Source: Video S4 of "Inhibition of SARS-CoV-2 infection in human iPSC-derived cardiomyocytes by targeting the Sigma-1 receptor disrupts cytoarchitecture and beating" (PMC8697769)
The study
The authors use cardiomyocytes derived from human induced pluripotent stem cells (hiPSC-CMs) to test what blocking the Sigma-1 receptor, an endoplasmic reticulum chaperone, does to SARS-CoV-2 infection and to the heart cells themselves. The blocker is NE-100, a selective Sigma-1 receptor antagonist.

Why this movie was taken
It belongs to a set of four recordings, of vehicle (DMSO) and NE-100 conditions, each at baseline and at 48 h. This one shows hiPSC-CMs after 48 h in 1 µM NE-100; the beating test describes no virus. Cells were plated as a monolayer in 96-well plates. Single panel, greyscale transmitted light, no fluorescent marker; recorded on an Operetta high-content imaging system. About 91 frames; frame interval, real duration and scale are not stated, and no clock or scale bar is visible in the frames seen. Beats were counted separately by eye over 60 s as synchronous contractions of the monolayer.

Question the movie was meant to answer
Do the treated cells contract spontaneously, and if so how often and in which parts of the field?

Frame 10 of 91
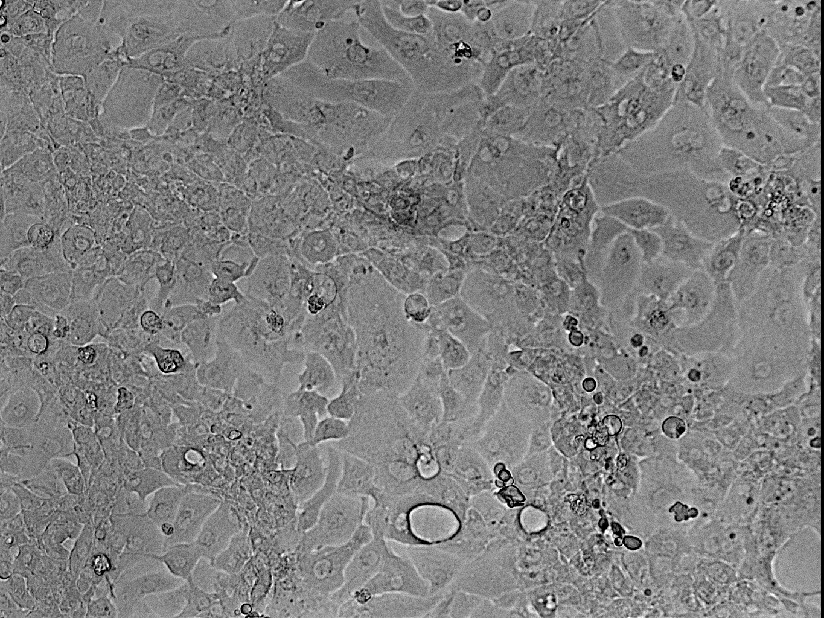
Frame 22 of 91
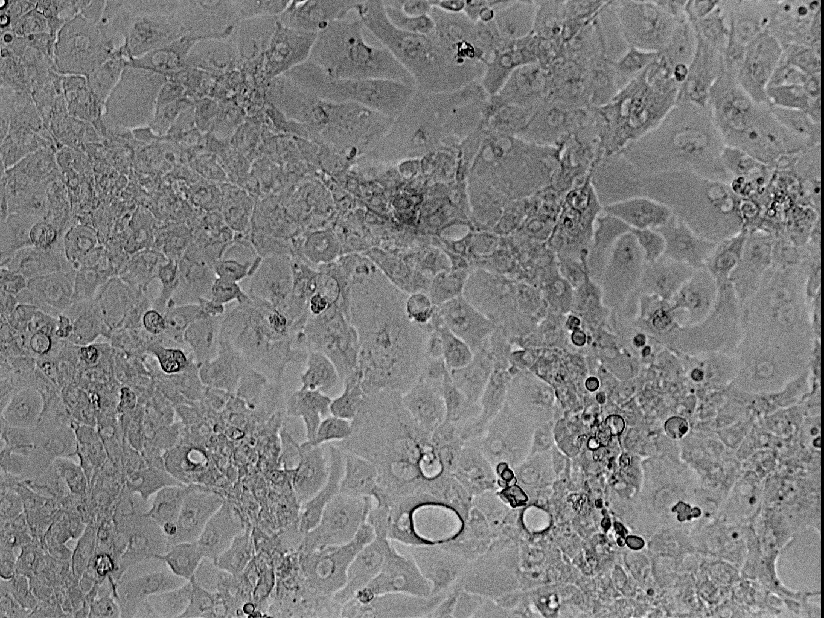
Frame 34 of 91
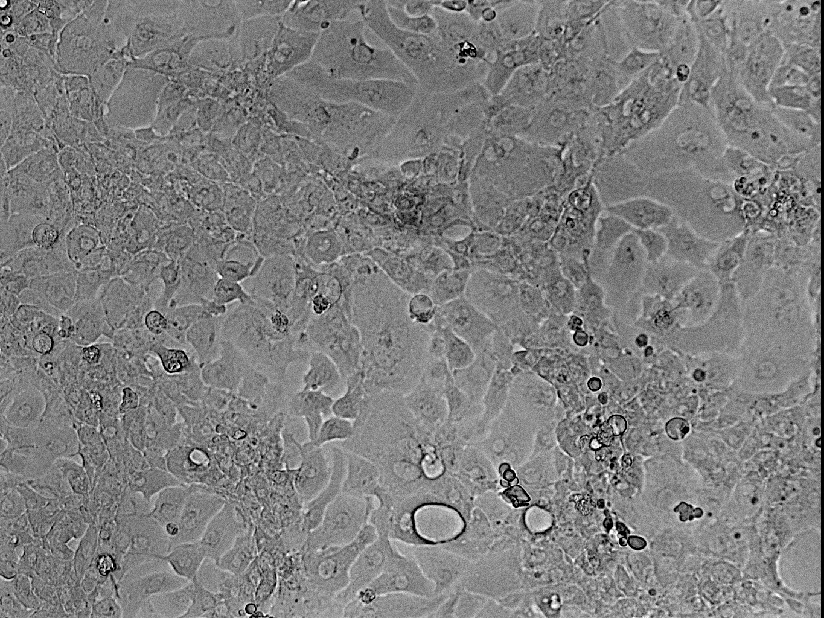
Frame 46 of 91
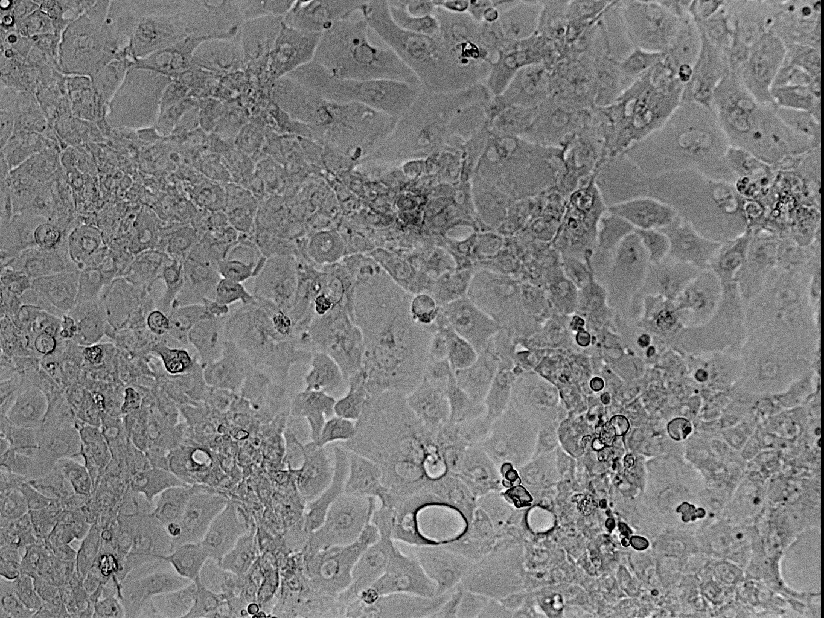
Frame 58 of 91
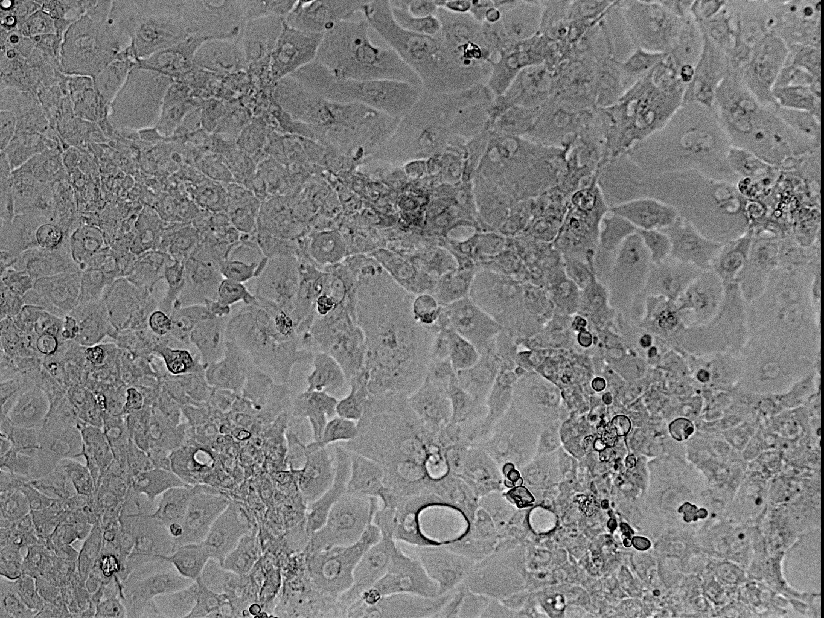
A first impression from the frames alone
The spontaneous rhythm seems to slow during the recording. The noted beats (3, 7, 12, 16, 21, 27, 31, 36, 41, 47, 51, 56, 63, 68, 74, 80, 85) average 4.5 frames apart for the first four intervals, 5.0 for the next four, then 5.5 and 5.5. The first eight intervals average 4.75 and the last eight 5.5, roughly 16% longer. The notes call the rhythm regular at five frames and miss this trend. Timing is coarse, but one frame of error at either end shifts each four-interval mean by only about a quarter to a half frame. Possible causes are cooling once the plate leaves the incubator, an initial mechanical stimulus from stage movement that wears off, a light effect, or use-dependent slowing under NE-100. The common drift is also fastest early, so one thermal or mechanical settling process could underlie both. If so, part of the apparent NE-100 slowing could depend on when each well was filmed.

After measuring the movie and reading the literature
Heart-cell beating slows a little during filming
In one movie of lab-grown human heart cells treated with a Sigma-1 blocker, beats grow about 16% further apart during the recording; one untreated movie appears to do the same, so the drug need not be the cause, but what causes it was not tested.

The treated sheet's beats do spread out during this movie, but the evidence is moderate and the cause is untested. No file carries frame times or temperature, which are the tests a cause would need.

What is seen: after removing image drift, local tissue motion gives 17 of the reader's 17 beats and no others, and each half of the field gives the same list. The gap grows from 4.75 frames in the first eight intervals to 5.50 in the last eight. A steady rhythm leaves timing errors up to 1.7 frames; allowing for jitter and one-frame sampling, the chance of so strong a trend is 1-4%. A sub-frame estimate gives 4.6, 4.9, 5.5 and 5.6 frames by quarter. Against this, beats from 21 onward keep the direction but not significance (p=0.22), and a shared clock change of the size the untreated baseline movie could hide would leave p=0.08.

The other movies help only partly. One of three, untreated cells at 48 h, also slows: 14, 12 and 10 beats in successive thirds, p=0.0007. This survives the clock correction (p=0.0017) but weakens to p=0.07 or 0.25 if its faintest beats at frames 17-21 are not counted. Those faint beats are evenly spaced by two frames and stand above their neighbours, so I keep them. The two baseline movies show no secure slowing, but the test would often miss one there (power 45-60%). Two of four movies, one well each, is the whole basis.

If the untreated movie is right, NE-100 is not needed for the slowing. I favour a culture settling after being moved, disturbed or cooled, at about 50%; this is inference. Cooling is known to slow such cells (PMC10098744), but by that series several degrees would be needed within a clip. The reader's proposal that drift and slowing share a cause is not supported: drift rate is nearly flat after about frame 20 while beats continue to spread, and the movie with most drift is not the one that slows most.

For the paper's result the consequence is small. Treated cells beat less often than untreated 48 h cells in the first, middle and last thirds (6 against 14, 6 against 12, 5 against 10), and no change in that ratio can be detected. The paper's rates come from 60 s counts on another microscope, Fig. 4E plots averages only, and the text read to the end does not mention slowing within a recording. Faster, time-stamped filming of rested wells at logged temperature would settle it.

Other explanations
1. Ordinary wandering of a jittery rhythm, about 20% for the main movie. For: p only 0.01-0.04; p=0.22 from beat 21. Against: sub-frame p=0.005; curve shape consistent through quarters.
2. Uneven camera timing, about 15%. For: no time stamps; a shared clock correction brings the main trend to p=0.08. Against: the untreated 48 h trend survives that correction (p=0.0017), and the untreated baseline keeps exactly three frames per beat from 57 to 90. Separate faults in separate files cannot be excluded.
3. Cooling alone, about 20%, contained in the main explanation. For: published counts in one group 78, 62, 37, 29 per 60 s at 36, 32, 28, 24 C. Against: the changes would need roughly 4-5 C (main) and about 7 C (untreated) within a clip, by my arithmetic. Relaxation tails give a weak, non-decisive hint: +1 frame 0.037 +/- 0.008 early, 0.060 +/- 0.015 late.
4. Use-dependent slowing by NE-100, about 10%. For: the drug is present. Against: one untreated movie slows at least as much, subject to the faint-beat caveat. A drug contribution is not excluded.
5. Aliasing, about 5%. The multi-frame relaxation ramp between main-movie beats argues against it; the untreated movie's early two-frame rhythm is less safe.
6. Light effect: no evidence either way.
Percentages overlap where stated.

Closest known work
Nearest: PMC10098744 (opened by passages): hiPSC-CM beating frequency falls with temperature and stops near 20 C. Same: recording conditions change rate. Differs: controlled temperature steps and force sensor. What is left as new is only a slowing within two unlabelled-time movies of this data set, cause untested.
PMC7357169 (opened by passages): contractility study with 37 C pre-equilibration, temperature-controlled stage and time-matched controls. Same: guards against such drift. Differs: no such slowing in passages read.
PMC6773847 (opened by passages): beat-rate variability at controlled 37 C. Differs: slowing after handling not found in passages read.
PMC8697769 (source, opened): between-group slowing only.

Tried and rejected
Raw frame differences: dominated by drift, show only the strong frames. Running-median detrending distorted the last frames of two control movies; replaced by robust polynomial. Drift as shared cause: time course and size do not match. Focus: no matching trend. My first version said the slowing occurs 'drugged or not' and that timing changes the size of the drug effect: narrowed, because the untreated trend leans on faint beats and the ratio change is undetectable. 'Baseline movies do not slow' also withdrawn: power only 45-60%. One call failed on a software argument and was rerun.

